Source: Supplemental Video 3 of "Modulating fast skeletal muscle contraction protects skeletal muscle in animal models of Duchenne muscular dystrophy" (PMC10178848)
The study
The authors use EDG-5506, a small-molecule inhibitor of fast skeletal muscle myosin, to test what part contraction of fast muscle fibres plays in injury of muscle lacking dystrophin. They work with mdx mice, a model of Duchenne muscular dystrophy, and with dystrophic dogs.

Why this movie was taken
It is one of three videos from the ex vivo lumbrical muscle experiments. An isolated mdx mouse lumbrical muscle is mounted horizontally on a force transducer at 25 °C, with sarcomere length set to 2.5 µm, and stimulated electrically. The injury protocol is 12 isometric tetanic contractions, each 1 s at 125 Hz, 1 min apart. Muscles were incubated for 1 h with or without EDG-5506; the caption does not say which condition or dose this video shows. Single panel, apparently ordinary transmitted light from a digital camera (Nikon D750); no fluorescent marker is evident and the brown colour reports nothing specific. No clock is printed, and the playback speed and the part of the protocol shown are not stated. The printed scale is 200 µm.

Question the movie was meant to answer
Does the appearance of the muscle and its fibres change over repeated contractions, and if so how, when and where?

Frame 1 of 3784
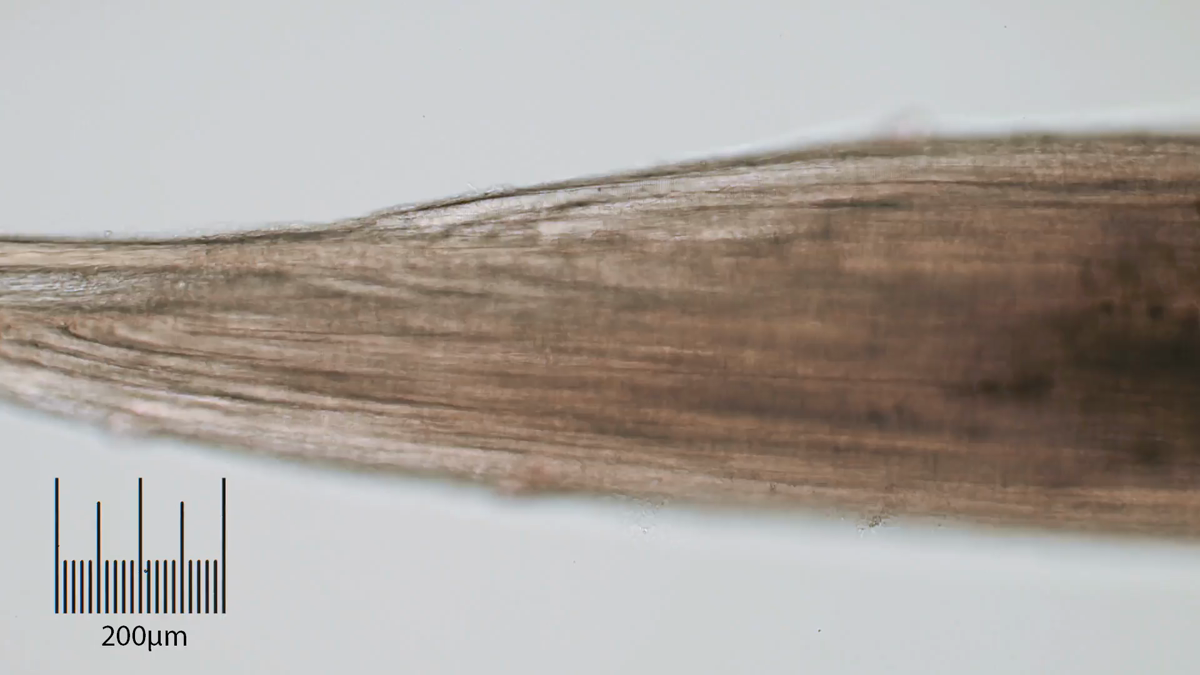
The muscle is a whole mdx lumbrical, a small foot muscle whose fibres run in parallel down the belly and gather toward the tendon, where the tissue narrows from nearly 0.5 mm to about 0.2 mm. Mouse lumbricals are generally regarded as mostly fast-fibred. Each stimulus normally depolarises the sarcolemma, calcium leaves the sarcoplasmic reticulum, and myosin pulls on actin. At 125 Hz the twitches fuse into a tetanus, and with the ends held, force rises with little overall shortening. Dystrophin normally links the cortical actin of each fibre to the extracellular matrix and supports the membrane against this stress. Without it, the membrane is prone to small ruptures and calcium handling becomes abnormal (PMC9039762), which can drive local hypercontraction. EDG-5506 tests whether reducing fast-myosin force prevents this, but the condition here is not given.

The muscle appears to be at rest: its fibres lie long, smooth and mostly straight, curving only where they converge on the tendon, with no obvious clots or torn, retracted ends. Dark, blurred patches already sit in the thick belly. They probably reflect tissue depth or older dystrophic lesions, although earlier contraction damage cannot be excluded, so they are the baseline against which new dense zones must be judged. Sarcomeres are not resolved, so their state cannot be read directly.

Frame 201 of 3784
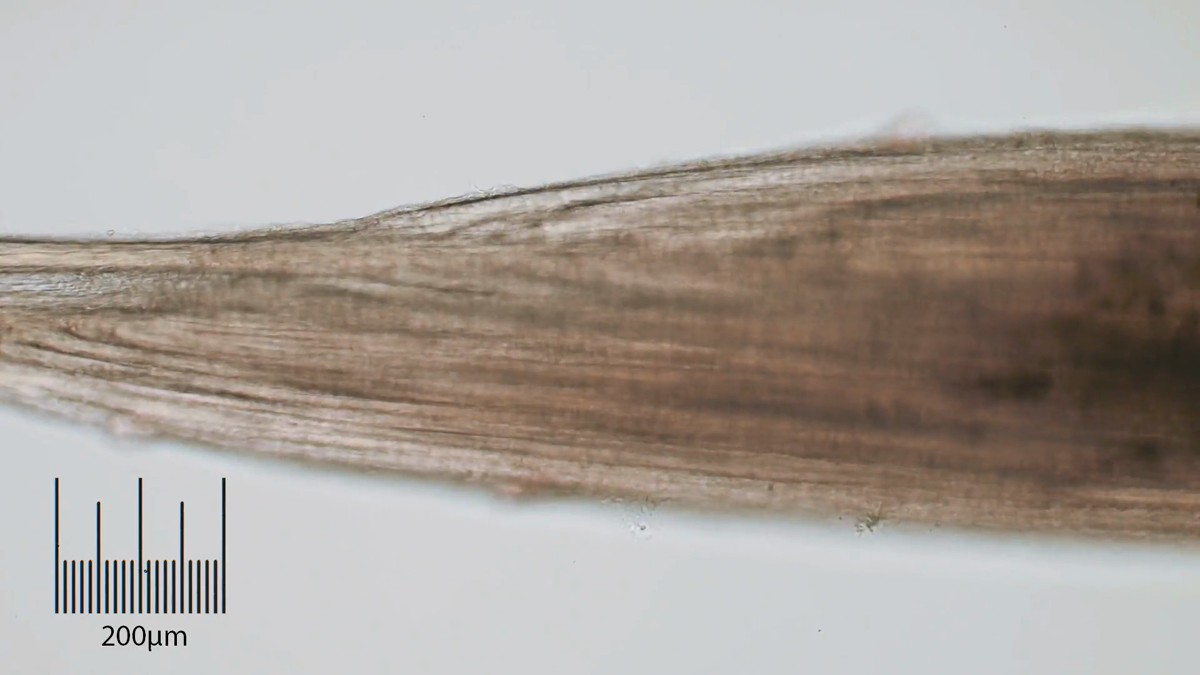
The muscle rests, then makes a brief contraction and relaxes. Fibres, margins and belly patches hold still until frame 176. At frame 183 the belly margin opposite the tendon shoulder stands about 20 µm further out, the tendon-side part of the belly is about 8% wider, and the dense patches slip away from the tendon. By frame 190 most of this has recovered, so the event lasts fewer than 14 frames. Such a fast, reversible bulge fits a tetanus: cross-bridges pull, the compliant tendon gives a little, and the fibres let go as the sarcoplasmic reticulum takes calcium back up. The stimulus itself is not shown.

Relaxation has a slow tail. Around frame 201 the margin still sits about 4 µm out and the belly is about 1% wider than before, so the muscle has not finished settling. Slow recoil of tendon and connective tissue is a likely cause; a few fibres relaxing slowly is another.

The fibres remain long and continuous and the dense patches match the earlier ones, so this contraction leaves no visible hypercontraction or tearing.

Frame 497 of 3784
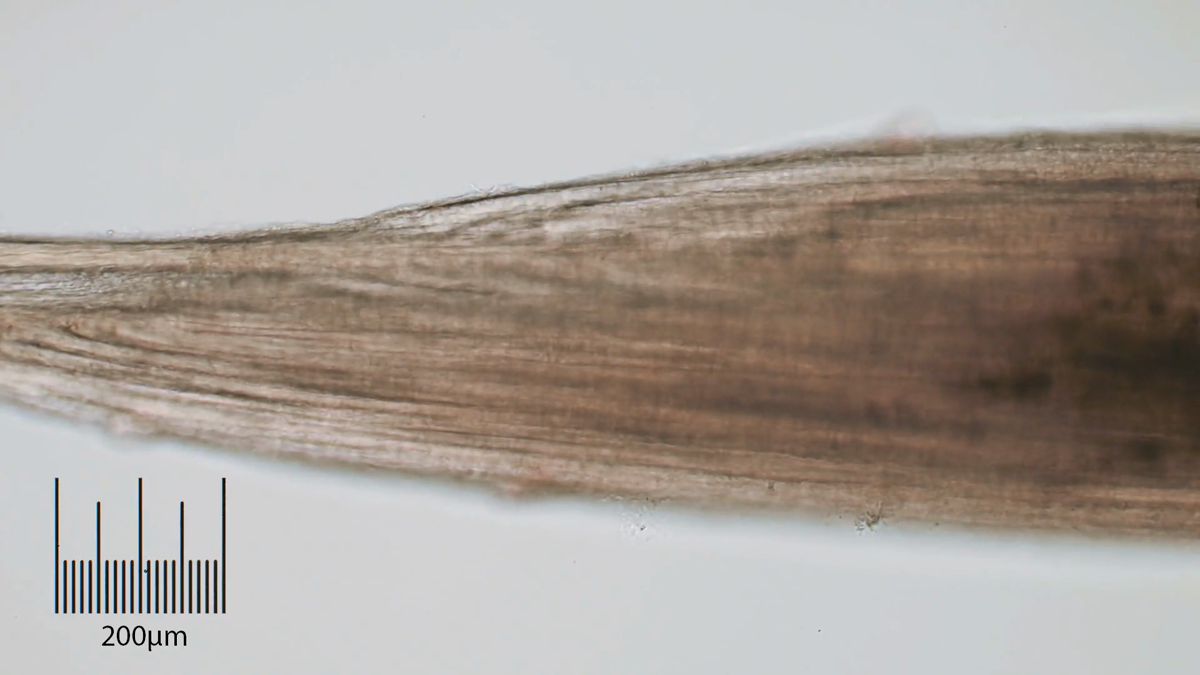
The muscle contracts a second time and relaxes. At frame 365 the belly margins bulge outward, by about 17-22 µm opposite the tendon shoulder, and the pale tendon tissue reaches toward the belly. The muscle is at rest at frame 358 and largely recovered by frame 372, although a slow settling continues past frame 400. The event comes about 180 frames after the contraction near frame 183, so a repeated stimulus is likely.

The whole visible end is pulled away from the tendon, by about 10 µm where the fibres join it and 15-20 µm in the belly. This is what cross-bridges stretching the tendon should do. However, the visible stretch does not itself become measurably shorter, so most shortening probably happens beyond the view, and some of the widening may be the muscle rolling or rounding its cross-section.

Between the two contractions the muscle rests about 2-3 µm from where it first lay, a small resettling that fits slack being taken up. The fibres remain continuous, with no clot or tear, though membrane leakage would be invisible here.

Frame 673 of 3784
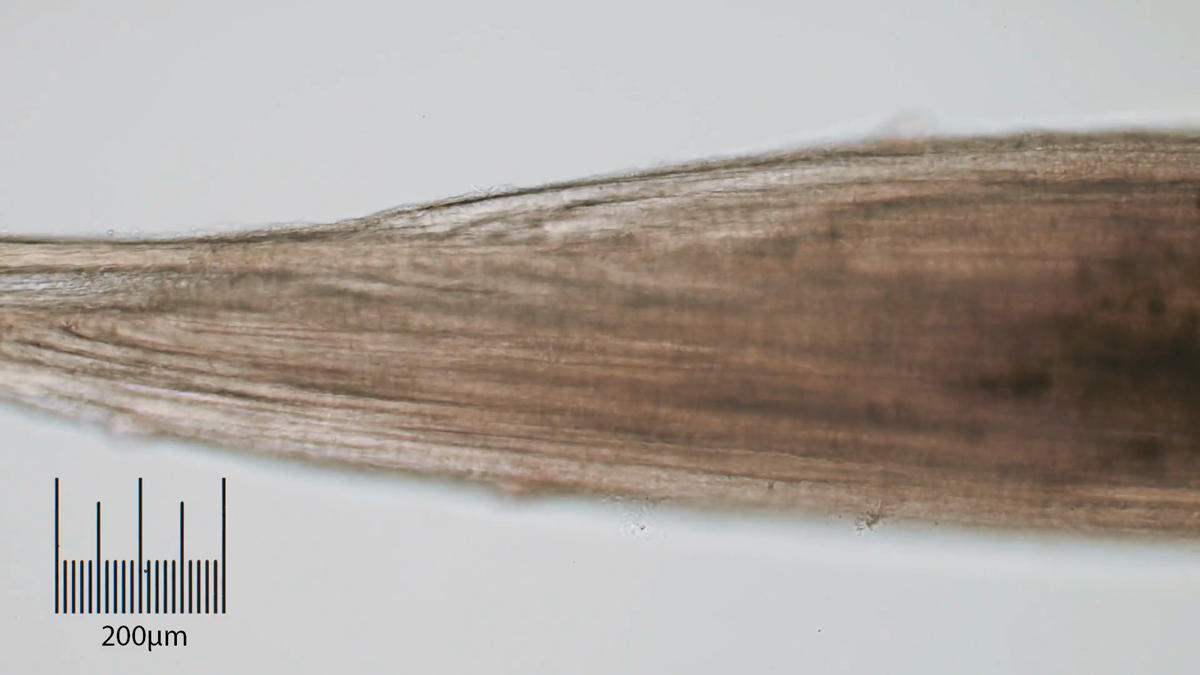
The muscle contracts a third time and relaxes, keeping a spacing of about 180 frames. It is at rest at frame 540; at frame 547 the belly margin opposite the tendon shoulder stands 6-12 µm out, and by frame 554 it is about half-way back, with the wavy tissue at the tendon shoulder returning with it. The movement looks only about half that at frame 365, but its timing suggests that the sampled moment falls on relaxation, after cross-bridges have begun to detach, so it does not show weaker force.

The slow tail follows again: over the next few tens of frames the last few micrometres recover. Recurrence after each contraction suggests a property of the whole preparation, such as viscoelastic tendon and connective tissue, rather than a new injury.

The fibres stay long and continuous at rest, and each dense patch keeps its size and, within about a micrometre, its place. This contraction therefore adds no visible hypercontraction or tearing; the fibres probably restore low calcium between stimuli, though early membrane leakage would not show.

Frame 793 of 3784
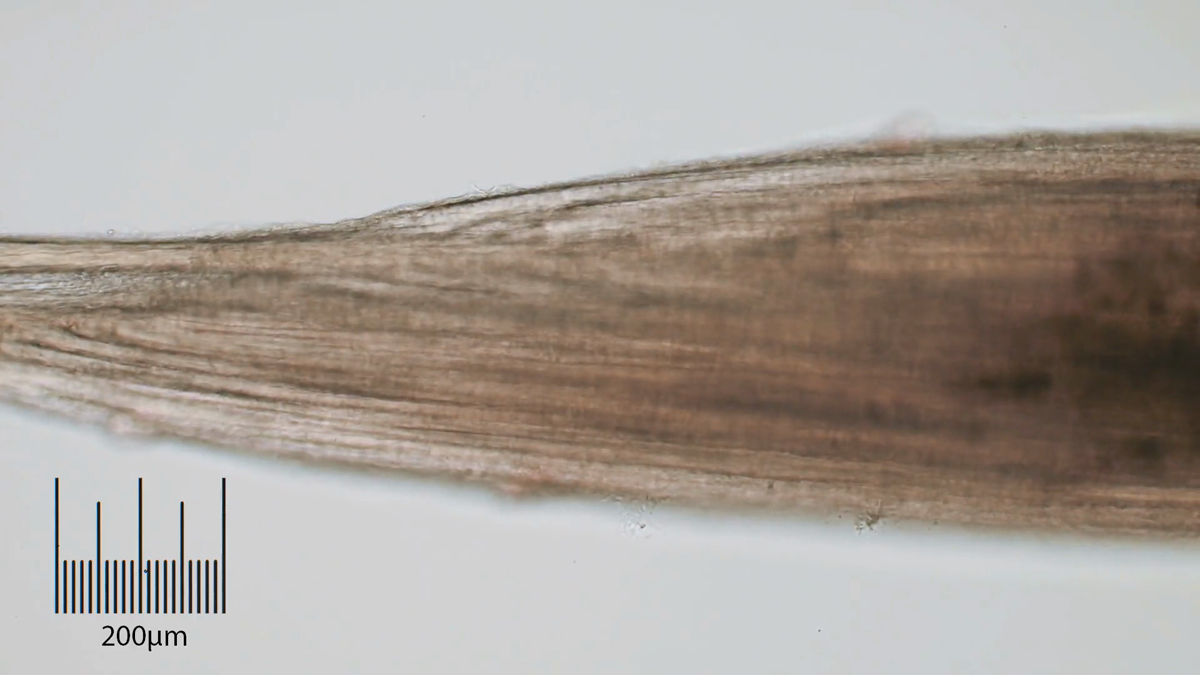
The muscle contracts a fourth time, fully and reversibly. At frame 722 the belly margin opposite the tendon shoulder bulges about 16-21 µm, close to the movement at frame 365, and the fibres near the tendon are drawn toward the belly. Most of this is gone by frame 729. It comes about 180 frames after the third contraction, so the stimulus is evidently regular.

The return of a full-sized bulge supports reading the small movement at frame 547 as a contraction caught while relaxing, not as a failing muscle. Excitation, calcium release and cross-bridge pull therefore still work in enough fibres to move the whole belly, although bulge size is not a measure of force.

After the usual slow settling, the dense belly patches keep their size and spacing, and the fibres between them and the tendon remain continuous. Four contractions have thus produced no visible hypercontraction. That fits either protection or injury still below what transmitted light can resolve, such as small membrane leaks.

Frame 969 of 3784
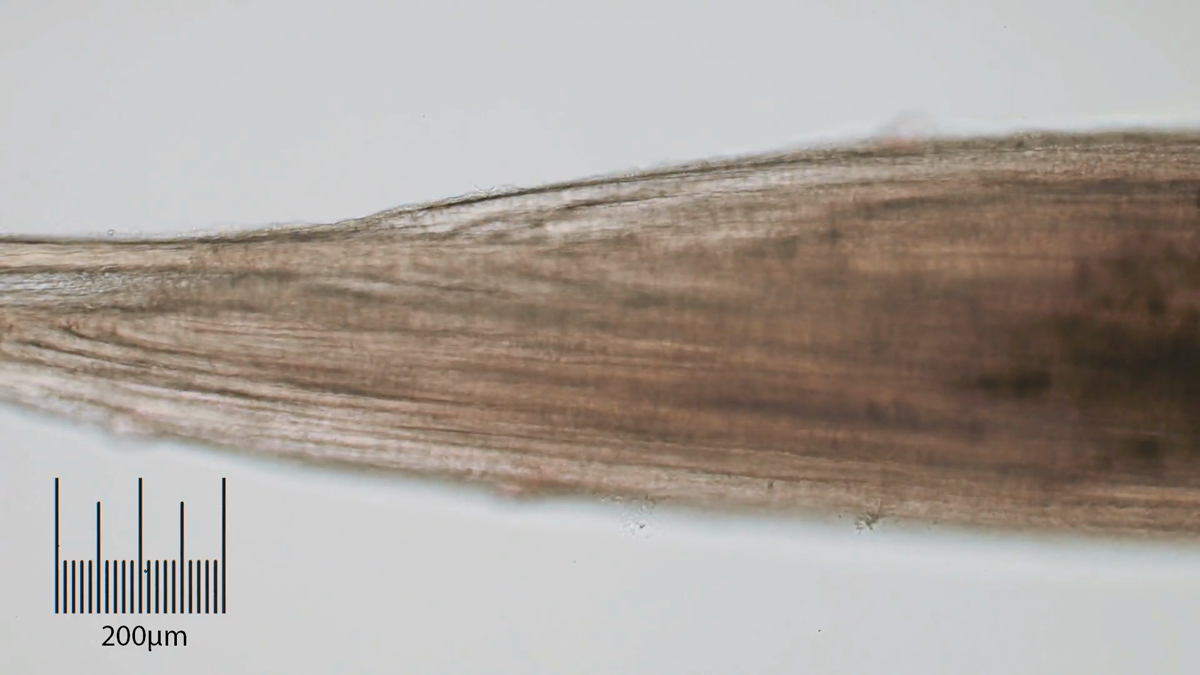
The muscle contracts a fifth time and relaxes. At frame 904 the belly margin opposite the tendon shoulder bulges about 16-21 µm, as at frame 722, and by frame 911 most of it has recovered, with the last few micrometres settling over the following tens of frames. The spacing from the fourth contraction is again about 180 frames.

A bulge that keeps its size means that the stimulus still recruits the fibres and that their cross-bridges still load the tendon. In fibres without dystrophin, each tetanus stresses a poorly supported membrane, so any leak would be expected to add up from one contraction to the next; no growing resting stiffness or lasting bulge is seen.

The dense belly patches keep their size and spacing, and the fibres running from them to the tendon stay continuous. Most fibres are probably still clearing calcium between stimuli. That fits protection by EDG-5506, but equally an untreated muscle early in its injury.

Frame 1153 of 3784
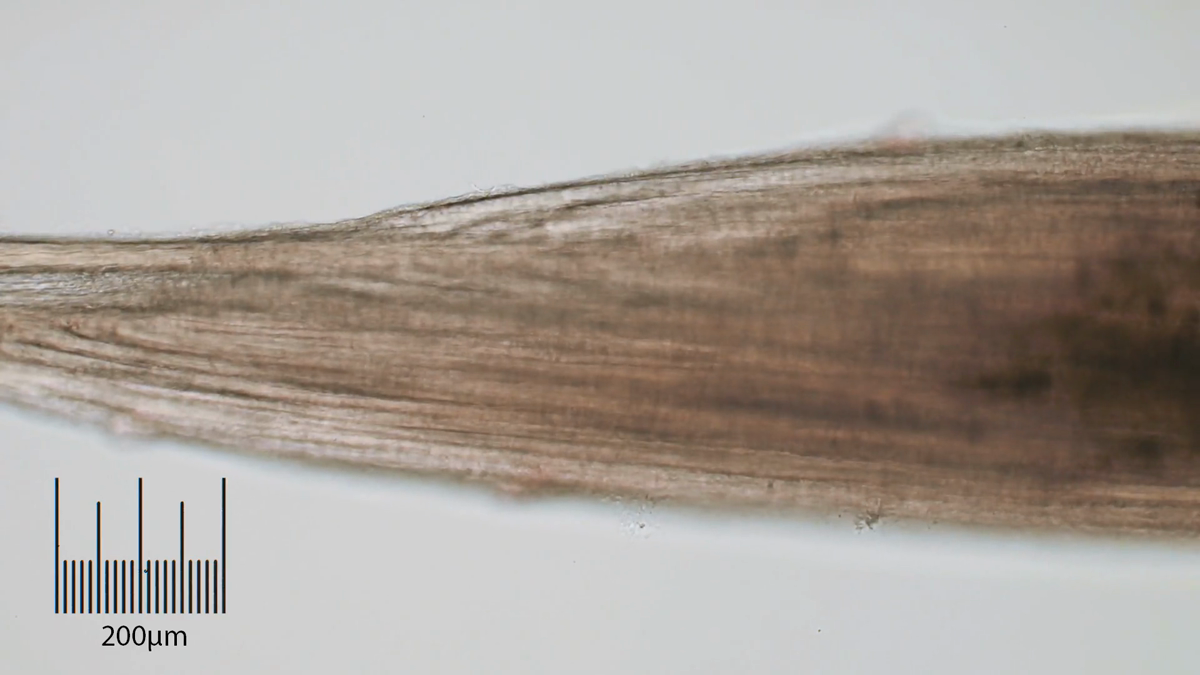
The muscle contracts a sixth time, about 180 frames after the fifth, and relaxes. At frame 1086 the belly margin opposite the tendon shoulder stands about 13-16 µm out, and by frame 1093 most of this has recovered. The bulge is a little smaller than at frame 904, but the timing suggests that it was sampled as relaxation began, so a drop in force cannot be inferred.

The slow tail again fades over a few tens of frames, and the muscle drifts into no contracture. The wavy tissue at the tendon shoulder returns to nearly the same form, as expected if tendon and connective tissue recoil once cross-bridges detach.

The dense belly patches keep their size and edges, and the fibres between them and the tendon stay continuous, so hypercontraction has not visibly spread along or between fibres. Most fibres are probably still keeping resting calcium low, although small membrane leaks would not show.

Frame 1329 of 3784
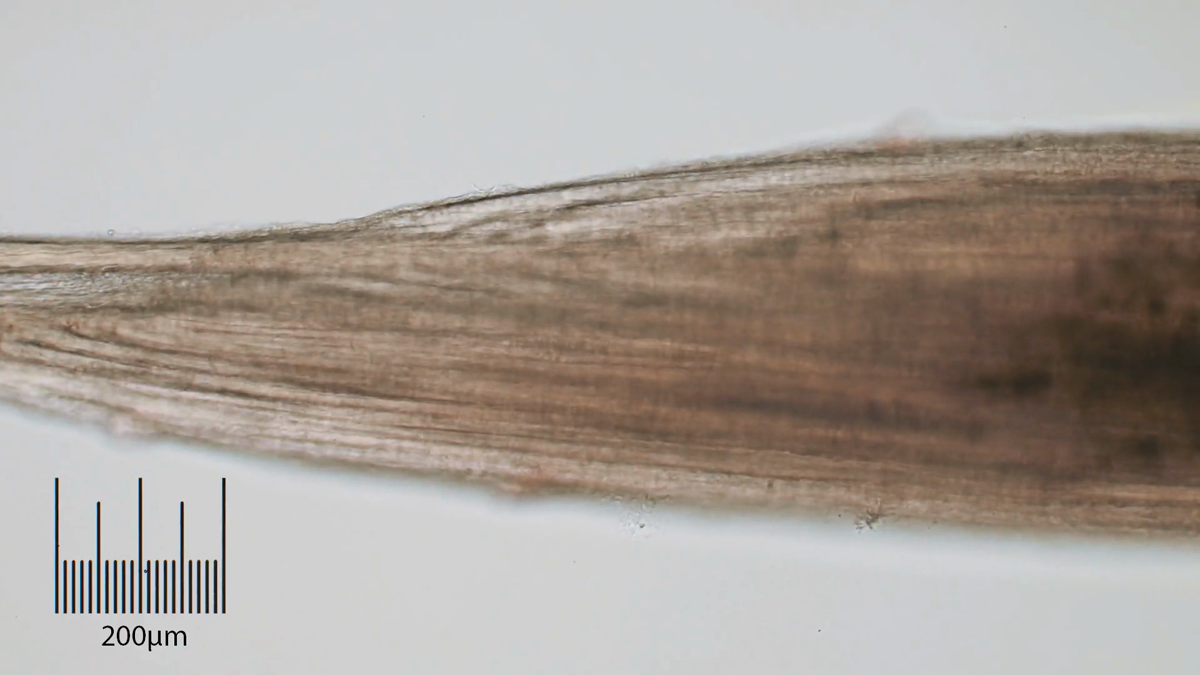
The muscle contracts a seventh time and is caught while relaxing. At frame 1268 the belly margin opposite the tendon shoulder stands only 5-10 µm out and the belly fibres are slightly shifted; by frame 1275 about half of that has gone. It comes on the same 180-frame schedule, and this moment should fall some frames after the stimulus, so the small movement reflects cross-bridges already letting go rather than a weak contraction.

The late phase separates two steps of recovery. Most of the bulge is lost within a few frames, as expected when calcium is pumped back and cross-bridges detach, while the remainder fades over tens of frames, more likely from tendon and connective tissue than from lingering activation.

The fibres return to the same continuous course, and the dense belly patches keep their edges. There is still no visible hypercontraction or contracture, which suggests preserved calcium control in most fibres but does not exclude membrane leakage.

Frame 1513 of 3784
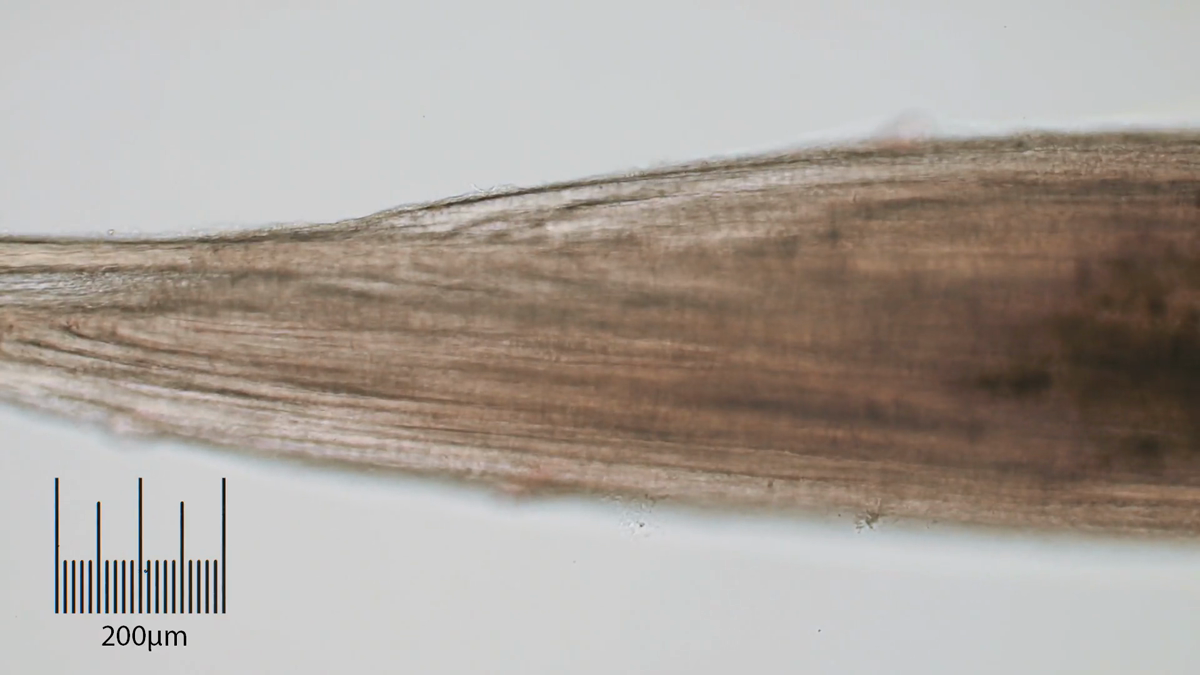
The muscle contracts an eighth time and relaxes. At frame 1443 the belly margin opposite the tendon shoulder bulges about 16-21 µm and the whole visible end is drawn away from the tendon, by more in the belly than at the fibre ends; most has recovered by frame 1450. The full-sized bulge shows that the small seventh movement was not a lasting loss of contraction.

The eight contractions were sampled at different phases, and together they trace one course: the muscle holds its full bulge for about three or four frames, then loses most of it over the next few. With a spacing of 180 frames, the active phase is about one sixtieth of the cycle. That matches a 1 s tetanus once a minute, so these are very probably the stimulated tetani, at about three frames per second of real time.

Afterward the fibres regain their continuous course, and the dense belly patches keep their size. No lasting hypercontraction is visible, so most fibres probably still clear calcium after activation. This fits protection, but undetected membrane leakage or later injury remains possible.

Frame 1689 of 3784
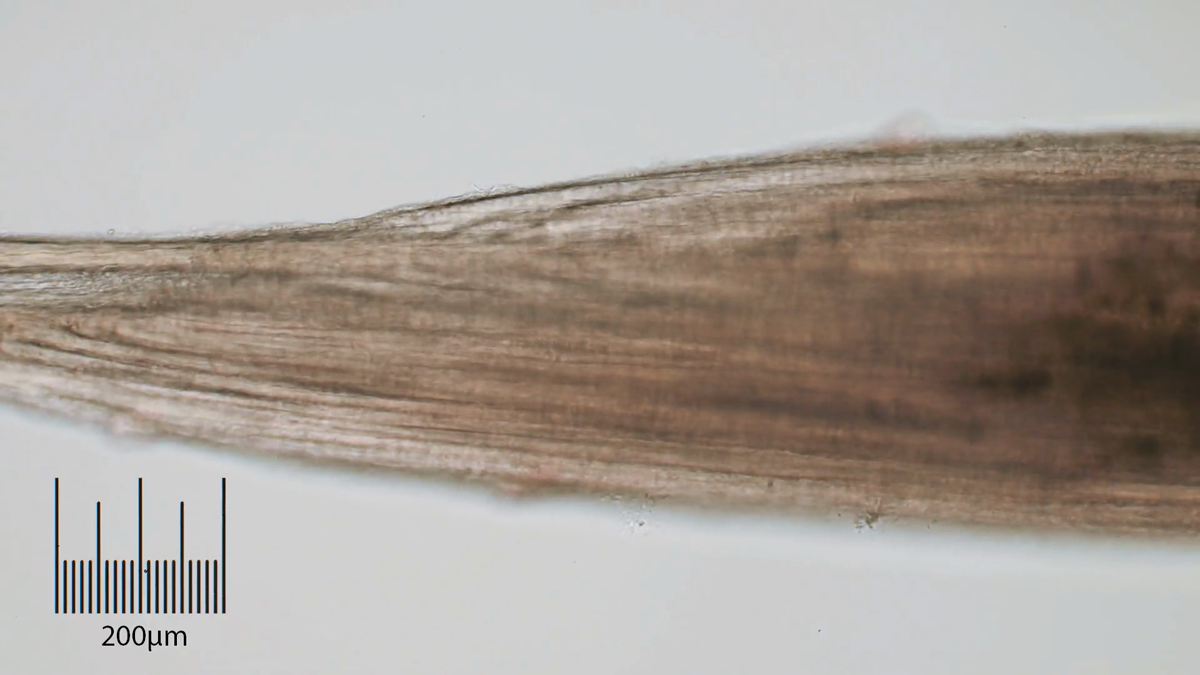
The muscle contracts a ninth time and relaxes. At frame 1625 the belly margin opposite the tendon shoulder bulges about 18-23 µm, as far as in the earliest contractions, and by frame 1632 most of this has recovered. The 180-frame schedule holds.

The muscle therefore still answers the stimulus fully enough to bulge as before. If many fibres had lost excitability or collapsed into clots, the movement should become smaller or lopsided; neither is seen. Bulge is only an indirect sign, since a slightly looser tendon could offset a loss of force.

The dense belly patches keep their edges and spacing, and the fibres keep their course into the tendon, so the earlier contractions have produced no delayed hypercontraction. Most fibres are probably holding resting calcium low enough to keep cross-bridges largely detached between tetani. That suits reduced mechanical stress under EDG-5506, but also an untreated muscle whose membrane leaks remain invisible in transmitted light.

